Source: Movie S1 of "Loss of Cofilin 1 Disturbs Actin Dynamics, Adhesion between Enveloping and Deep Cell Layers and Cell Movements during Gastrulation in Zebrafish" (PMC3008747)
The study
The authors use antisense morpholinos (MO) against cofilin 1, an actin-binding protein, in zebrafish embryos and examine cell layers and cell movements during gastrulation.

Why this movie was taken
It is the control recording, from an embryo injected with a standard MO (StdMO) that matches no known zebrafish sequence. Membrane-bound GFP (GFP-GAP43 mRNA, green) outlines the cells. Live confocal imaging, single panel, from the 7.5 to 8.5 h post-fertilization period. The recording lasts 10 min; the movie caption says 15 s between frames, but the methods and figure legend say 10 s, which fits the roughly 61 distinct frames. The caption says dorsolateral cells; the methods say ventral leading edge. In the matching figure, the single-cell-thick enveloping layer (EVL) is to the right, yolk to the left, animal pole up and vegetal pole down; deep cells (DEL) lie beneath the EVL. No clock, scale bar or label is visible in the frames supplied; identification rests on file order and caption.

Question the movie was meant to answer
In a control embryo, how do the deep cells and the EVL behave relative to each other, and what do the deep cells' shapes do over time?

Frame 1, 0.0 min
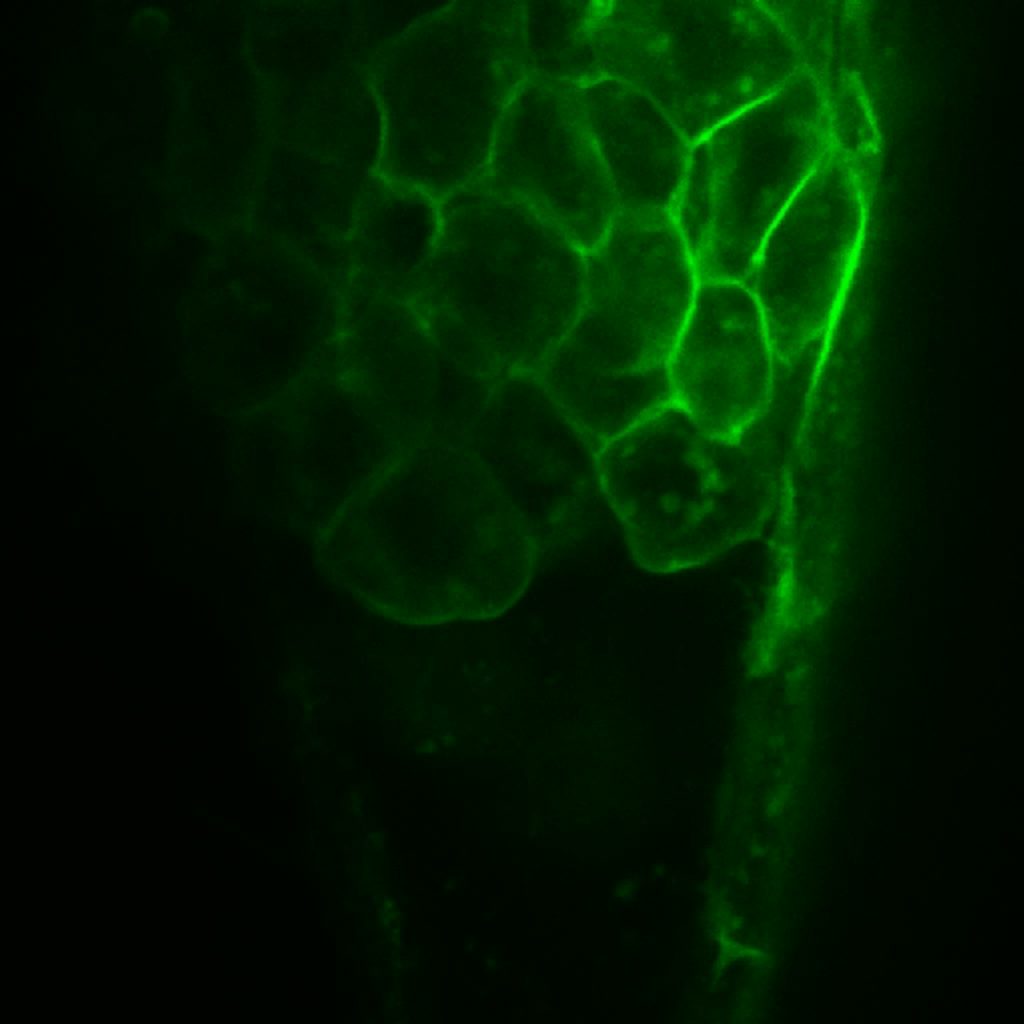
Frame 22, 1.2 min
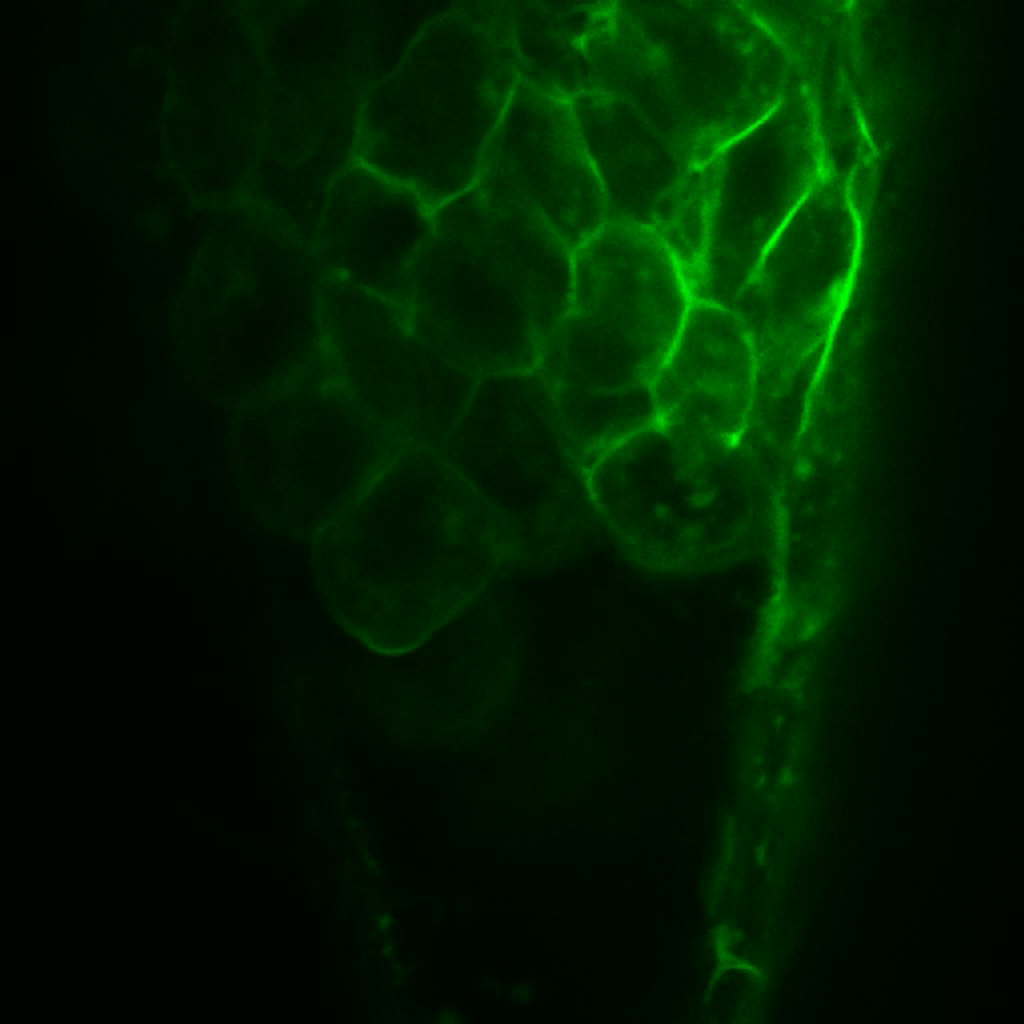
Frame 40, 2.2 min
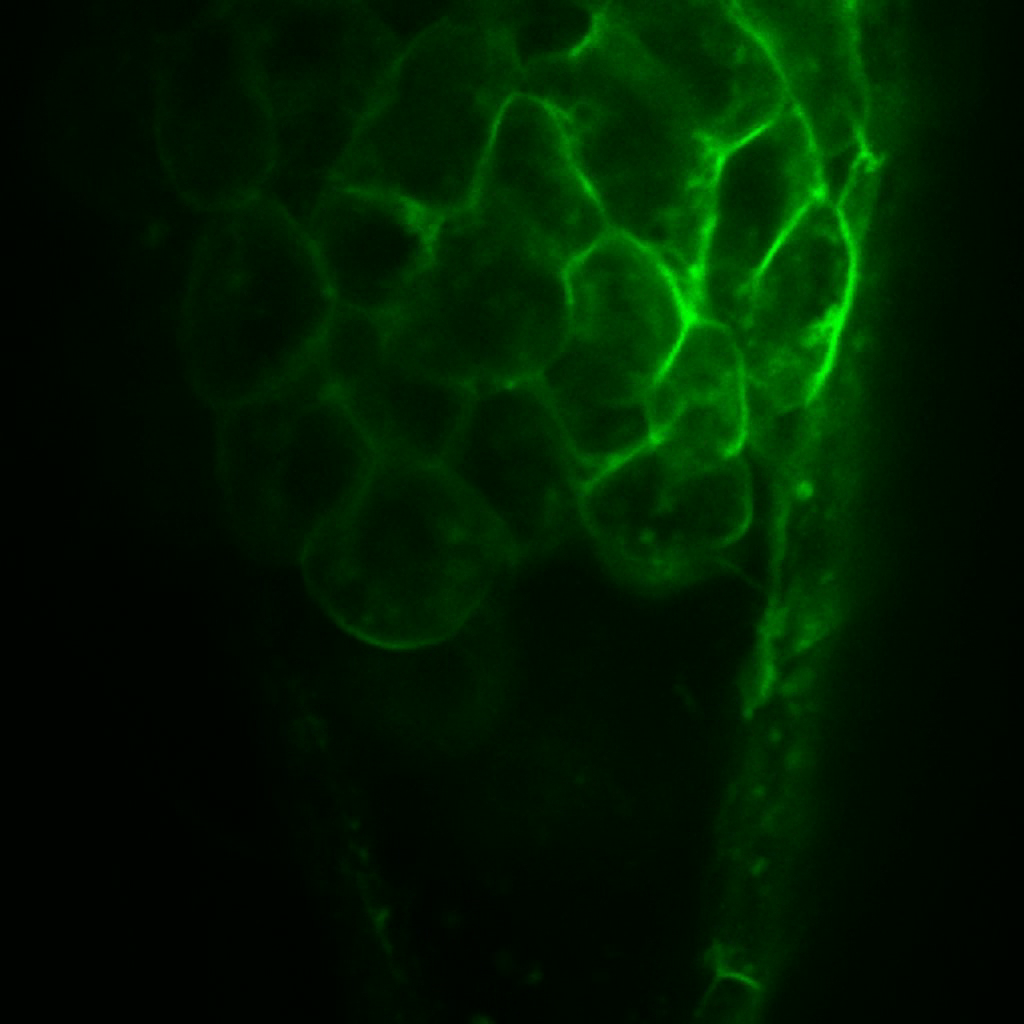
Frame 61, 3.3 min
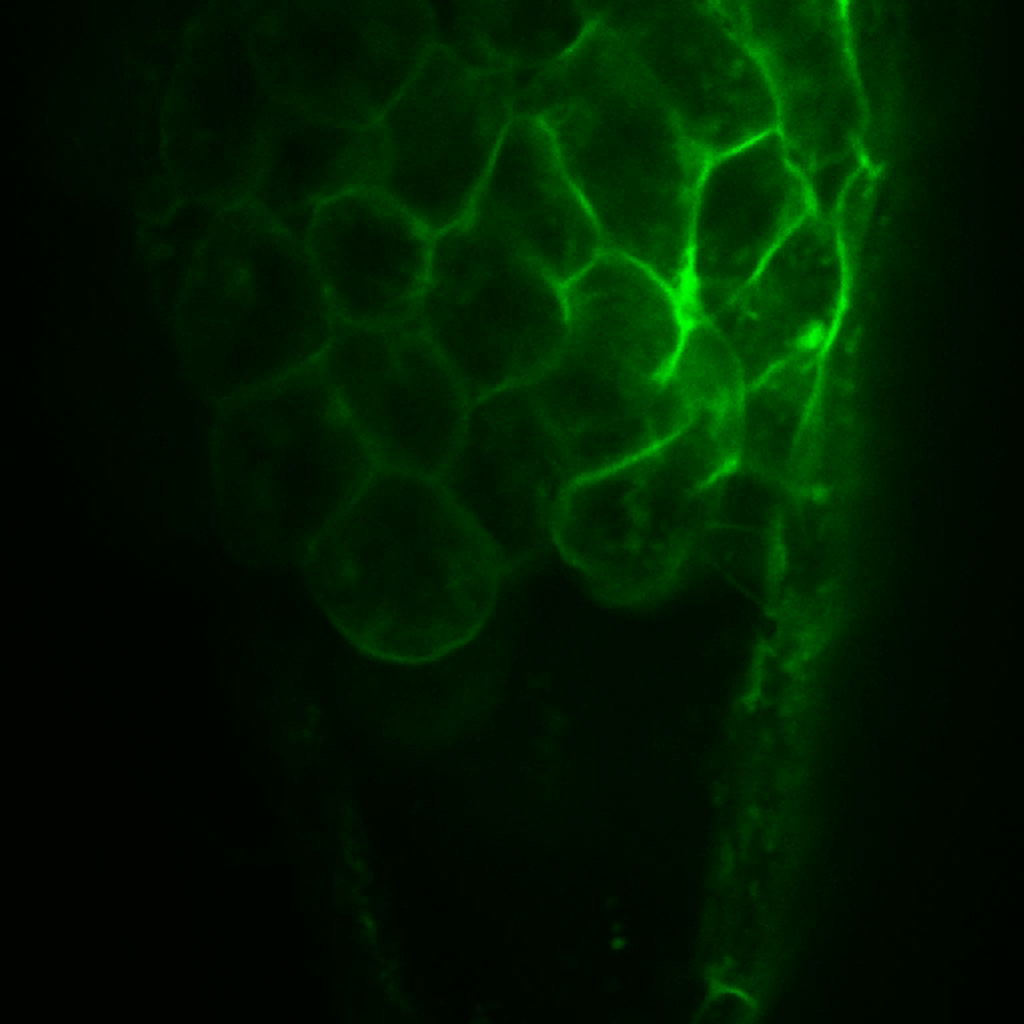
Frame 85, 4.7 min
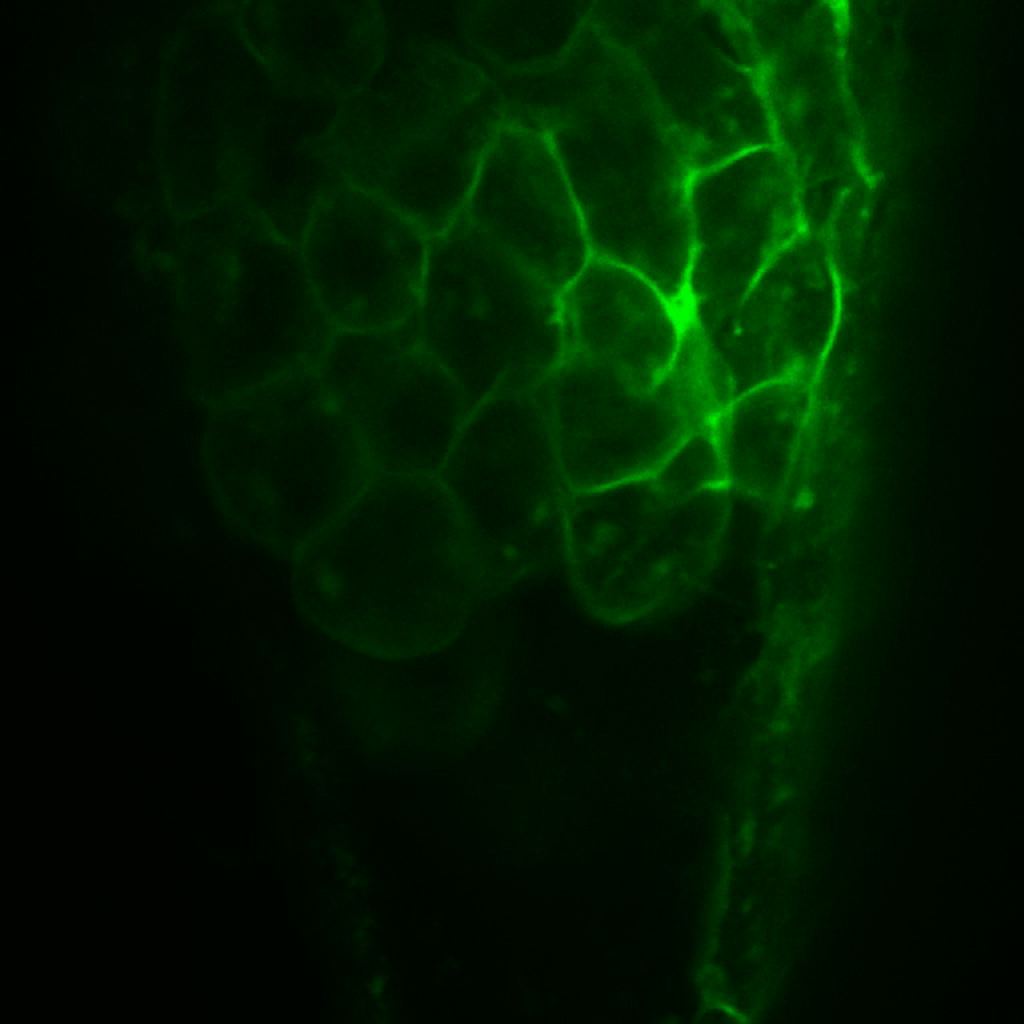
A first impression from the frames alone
Both new borders of the wedge cell end at membrane spots already present on the EVL side. Frames: a patch on the EVL grows from about 0.6 min, and a smaller round spot farther vegetally is visible from about 1.2-1.7 min, where the vesicle-filled leading cell was pressed against the EVL. After that cell rounds away (2.2 min), the spot stays. At about 2.8-3.3 min the wedge cell's two borders sharpen, one ending at the patch and the other at or beside the spot. The spot remains until about 7 min and drifts vegetally by an amount similar to the EVL. Inference: residual adhesions or membrane left by an earlier partner may mark the EVL and serve as docking sites for the next deep cell. That would give contact memory. The spot could also be an EVL vesicle, and the coincidence could be chance.

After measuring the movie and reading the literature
Bright EVL spot is bypassed, not a dock
In one zebrafish embryo, one deep cell's edges lined up for a couple of minutes with two bright membrane blobs on the surface layer, but the edges were already there, later moved past one blob and outlasted the other, so a lasting docking mark is not supported.

The deciding tests for contact memory (two membrane colours, a cadherin reporter, depth, many events) cannot be run here. What follows is one cell with two borders in one embryo.

What is seen. A round spot, 13-16 px wide, lies on the EVL side. It is faint at 0.5 min, bright by about 2 min and followed to about 7 min, drifting roughly with the EVL (about 55 px against 46-66 px from 1 to 7 min). A larger blob grows on the inner face farther up from about 0.7 min. From 2.5 to 4.8 min the wedge cell's lower border lies within 12 px of the spot in 13 of 15 images at x=790, though in 8 of 15 at x=775. At about 3 min its upper border points into the upper blob. The first reader saw a real coincidence, longer than a glance.

What does not hold. Neither border was newly placed: at 0.5 min a closed contour already met the EVL about 33 px animal of the spot, and a faint sheet marked the upper border in the first image. Neither border stays at its blob. The lower is vegetal of the spot in 10 of 10 images from 5.8 to 7.3 min, by 16-34 px. The upper bends beneath a free round body in the neighbouring cell and remains after that body fades at about 5.5 min.

Evidence the other way. At x=790 the border nearly kept pace with the spot for 2.3 min before moving ahead, so a brief hold is possible. Yet a border sliding at the mean rate would stay that close to any EVL point for 2.1-2.9 min, and it later keeps an equally steady offset where no such spot sits. The spot also brightened around the leading cell's contact, with short filaments, and a bright rod later lies between it and the border. Membrane uptake at that contact, or a focus change, could explain the brightening. The spot was visible across a dark cleft at 0.5-1.0 min, though an earlier touch cannot be excluded. The leading cell's thin tethers end elsewhere.

Ordinary explanation. EVL cells contain membrane-GFP vesicles (PMC8034978). Here 26-59% of EVL length is near a moderate punctum, but only 7% near one this bright; the match was chosen afterwards, so neither figure is a test. The morphant movie has puncta but no comparable event. The paper reports only tight attachment and dynamic shapes.

I favour a passing alignment with an EVL vesicle, plus a transient fold or bleb (about 70%). Identity and cause are inferred, not shown.

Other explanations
(a) Old adhesion or membrane residue docks the next cell: about 7%, mostly in a transient form. For: 2.3 min of near co-movement at x=790, brightening, rod. Against: 0 of 2 borders are retained; both had forerunners on the EVL; the leading cell's visible thin tethers (f40-85) end on the inner face away from the spot. 
(b) Membrane taken up or left at the leading cell's contact, with no docking role: about 15%. For: contrast gain and filaments. Against: visible at f10-19 across a dark cleft; a touch at f1-7 could still be its origin. 
(c) Focus or z-drift brightening fixed structures and turning tilted membranes edge-on: likely contributor to border sharpening and perhaps to the spot; not testable in one plane. 
(d) Noise, saturation or splicing: rejected (34 or fewer saturated pixels in sampled images; triplicate frames understood).

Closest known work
Nearest: PMC8034978 (passages opened): wild-type EVL cells have a small number of Lyn-eGFP cytoplasmic vesicular bodies, more in rab25 mutants. Same layer and similar label; no deep-cell borders studied. 
PMC2853574 (passages opened): cytoplasmic E-cadherin puncta in the EVL on loss of Chp or PIX; fixed tissue, no contact reuse. 
PMC2700972 (passages opened): E-cadherin and EpCAM on the basal EVL membrane and their role in deep-cell anchorage; no re-docking in the passages read. 
PMC3008747 (source, passages opened): tight attachment and shape change only. 
Searches gave no contact-memory report in this system by title and opening. Left as new: only one transient alignment of unknown meaning.

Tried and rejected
LoG tracking of the upper patch locked onto the EVL inner-face line, so that patch was judged by eye from the image series. Ridge traces at f40-43 (followed the leading cell) and f91-103 (jumped) were dropped. Kymograph lines cut the tilting EVL and were not used for numbers; its script failed on a library argument and was rerun. An independent speed from other EVL puncta gave 11 short tracks of 1-26 px/min, median 10.8, too scattered and including the spot itself, so it was not used to decide. The S2 automatic count includes EVL junctions, so it shows only that puncta occur. My first draft said the alignment lasted 0.5-0.8 min; the per-image check showed about 2.3 min and this is corrected.

